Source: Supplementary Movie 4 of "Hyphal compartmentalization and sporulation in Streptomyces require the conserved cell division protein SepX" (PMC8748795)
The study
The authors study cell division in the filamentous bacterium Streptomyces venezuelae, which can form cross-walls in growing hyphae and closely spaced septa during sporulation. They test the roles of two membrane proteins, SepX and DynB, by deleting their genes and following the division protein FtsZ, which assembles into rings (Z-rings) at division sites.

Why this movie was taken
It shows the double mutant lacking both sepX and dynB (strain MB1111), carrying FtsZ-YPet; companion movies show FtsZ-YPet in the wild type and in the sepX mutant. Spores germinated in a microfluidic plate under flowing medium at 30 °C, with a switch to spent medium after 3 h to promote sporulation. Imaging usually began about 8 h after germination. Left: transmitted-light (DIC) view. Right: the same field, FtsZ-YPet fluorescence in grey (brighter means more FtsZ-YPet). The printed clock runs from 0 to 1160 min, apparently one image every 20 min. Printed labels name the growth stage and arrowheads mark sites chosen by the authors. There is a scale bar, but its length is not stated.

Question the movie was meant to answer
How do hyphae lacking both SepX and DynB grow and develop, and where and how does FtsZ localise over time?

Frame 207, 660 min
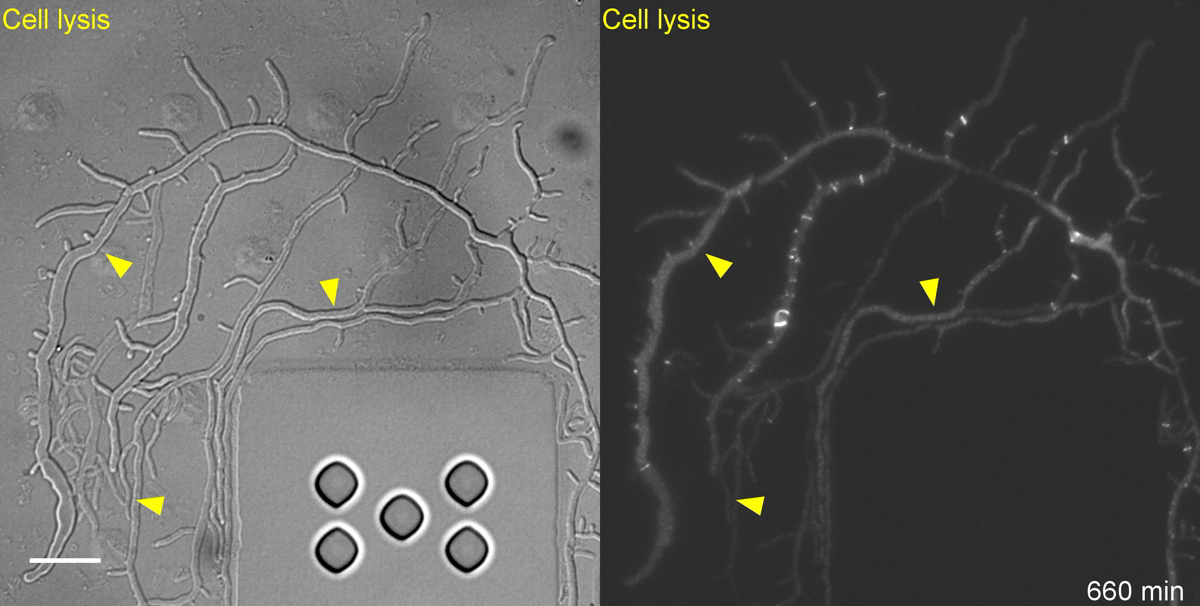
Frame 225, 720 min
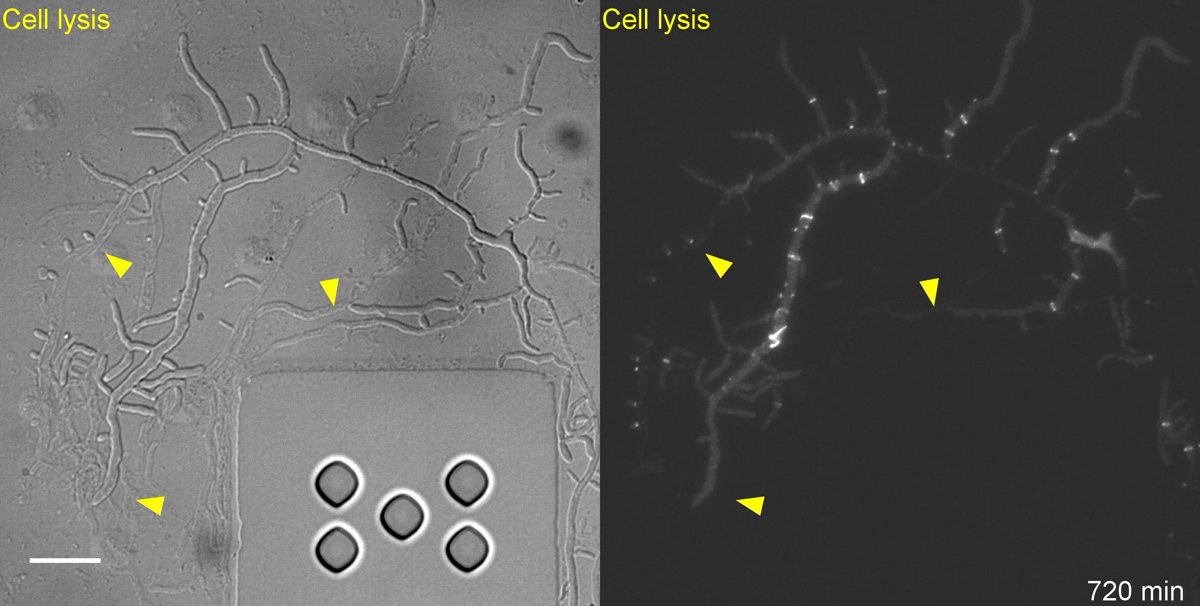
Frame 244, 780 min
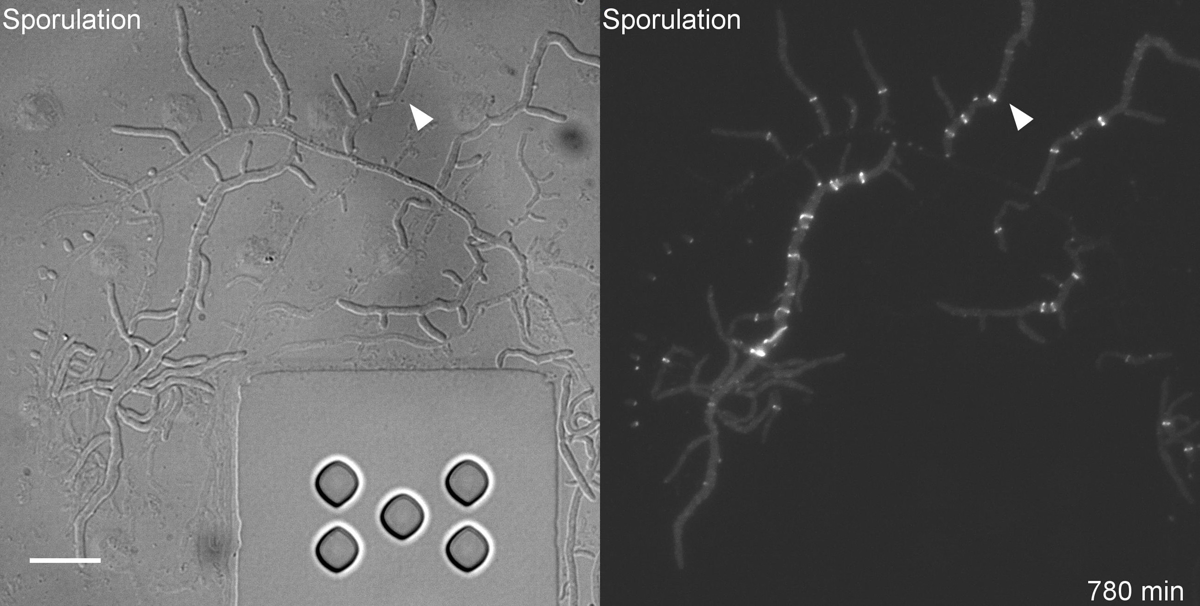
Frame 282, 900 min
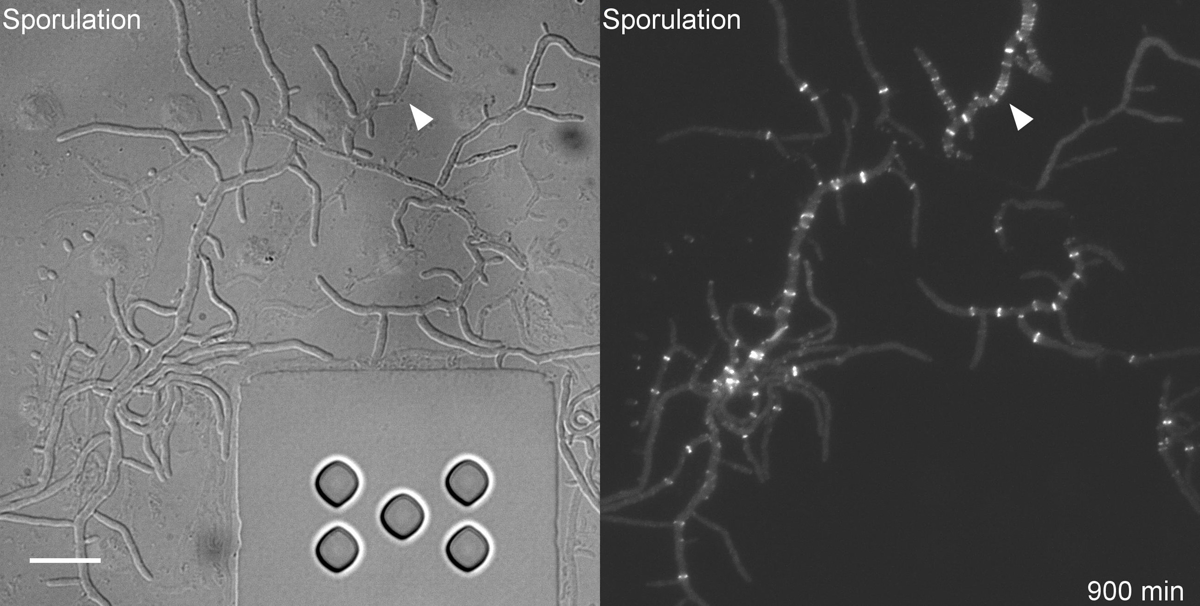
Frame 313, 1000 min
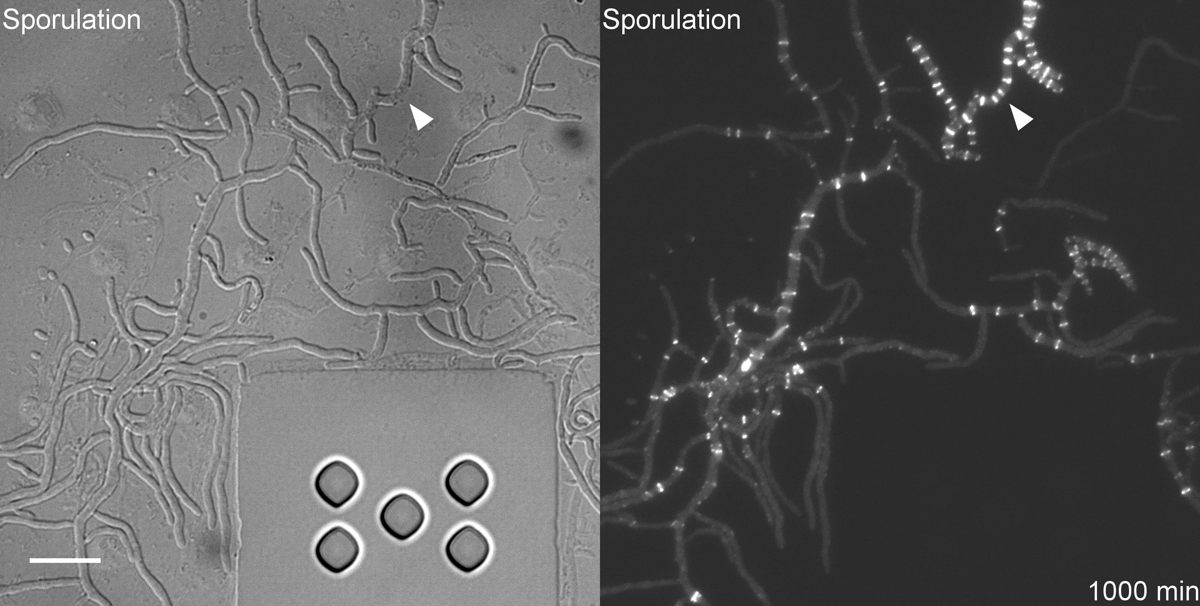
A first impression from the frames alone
Both collapse waves contain an emptied segment flanked by filled segments that have lost their FtsZ polymers. Seen: at 660 min the arc next to the germination centre is thin and dim, while the left hypha on one side and the centre on the other keep strong, smooth FtsZ-YPet without most bands. At 1100-1120 min a short, sharp-edged dark segment sits in the neighbouring hypha between bright, band-free stretches. Inference: the dark segment may be the breach, with damage reaching its neighbours as depolarisation or energy loss rather than immediate protein leakage. The sharp edges imply walls that block protein, yet polymers on both sides vanish within one 20-min interval. Cross-walls here might therefore hold protein but pass ions, small molecules or a death signal. A shared external trigger or a rapid domino of separate ruptures would look alike.

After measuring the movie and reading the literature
Rings dissolve as a bacterial network collapses
In two sudden collapses of one bacterial network, most FtsZ rings in the affected part vanished within 20 minutes; in the second the protein mostly stayed inside as an even glow while in the first much of it was lost at once, and the short dark stretches do not show that a rupture sent a signal through walls.

What is not tested comes first: there is no dye entry, membrane potential, septum label or imaging faster than 20 min, so neither the cause of collapse nor the order of damage can be read from this movie.

Two collapses occur, at 640-660 and 1080-1100 min. In the second, rings give way to a bright even lumen. In 3 of 3 regions measured the ring-like fraction falls at least twofold while total signal changes by 5% or less; along one traced hypha it changes by -2.4%. Some rings were saturated, so retention may be somewhat overestimated. DIC shows the thick hypha turning granular. FtsZ-YPet therefore moved mostly from rings into the cytoplasm there, before most of it left.

The first collapse differs. The left hypha also loses its rings, but 41% of its signal goes in the same step, and 51% in the cluster beside it, although overlap makes these numbers rough. Leakage and ring loss cannot be ordered. The dim stretch of the arc is a smooth gradient longer than 100 pixels, already the dimmest part before, with no sharp edge. The first reader's 'emptied segment' thus holds for 1 of 2 waves.

The dark segment in the second wave is real, 12-15 pixels long, at a former ring and a branch mouth. It drops to about half the earlier lumen level, and it later separates two pools that decay differently. It is 1 of 4 ring sites on that hypha; the other 3 filled smoothly. A second clear gap lies elsewhere. The side branch opening at the first gap was fading for 80 min beforehand.

Damage crossing protein-tight walls is not supported. In 2 of 2 boundaries I examined closely, the ringed neighbour kept or strengthened its rings. The paper reports almost no cross-walls without SepX, and large-scale lysis in this strain. Shared cytoplasm losing energy or turgor is the simplest account, about 60%, and is inferred. Against it, the pools on both sides of the first gap lost rings in the same interval; either the gap formed at collapse, the sides connect by another route, or the barrier passes small molecules.

The nearest known paper is the S. venezuelae ftsZ mutant study, where lysis spreads without cross-walls and membrane structures appear at death. What remains new is modest: ring-to-lumen redistribution with protein retained in one wave, in one field of one strain. No comparable collapse was seen by eye in the 3 other movies, and the automatic test is informative only for sepX.

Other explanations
1. Breach segment with damage passing through protein-tight walls (first reader). FOR: one pair of pools separated by a sharp gap lost rings in the same interval. AGAINST: no sharp segment in wave 1; the branch joined to the gap faded from 1000 min with no collapse beside it; at least one more gap exists; 2 of 2 examined neighbours across boundaries kept rings. About 12%.
2. Plain rupture with leakage, ring loss being secondary. FOR: wave 1 loses 23% of field signal in one step. AGAINST for wave 2: signal changed by 5% or less. About 15%, mainly for wave 1.
3. Outside trigger acting on all hyphae. AGAINST: intermingled hyphae stay ringed. About 8%.
4. Domino of separate ruptures: unresolved at 20 min, about 5%.
5. Display, bleaching or focus: background and surviving chain steady in wave 2; in wave 1 overlap and blur affect box totals, as the 30% fall of a surviving-branch box shows.

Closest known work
Nearest: PMC5680176 (opened, passages). S. venezuelae ftsZ mutant without cross-walls: limited damage gives virtually complete lysis; in wild type lysis stops at a cross-wall and the compartment behind survives; membrane invaginations appear as a product of death. Same: large-scale collapse, containment at walls. Differs: membrane dye, no FtsZ. Left as new: redistribution of FtsZ from rings to lumen with signal kept within 5% in one wave, and short dark gaps.
PMC4909990 (opened, passages): cross-membranes block or pass GFP in living S. coelicolor. Same: protein-tight barriers. Differs: no collapse.
PMC4990651 (opened, passages): alternating dye-permeable and impermeable segments of about 1 um; some barriers coincide with Z-rings. Differs: dyes, early mycelium.
PMC8748795 (opened): the source paper.
FtsZ delocalisation on loss of membrane potential is known to me from memory; checks returned no direct paper.

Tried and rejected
My own earlier claim that rings dissolve before the protein leaks in both waves was rejected: wave 1 loses 41% (left hypha) and 51% (lower-left cluster) of signal in the same step; the claim is kept for wave 2 only. Counting peaks as rings failed, since texture in the bright lumen is counted (38 to 58 in the main hypha). First collapse detector discarded because it missed wave 2; the second is uninformative for two of three other movies. The dark segment as a merely unchanged living compartment: rejected, its signal halved and its ring went. Phage: one search, nothing matching.

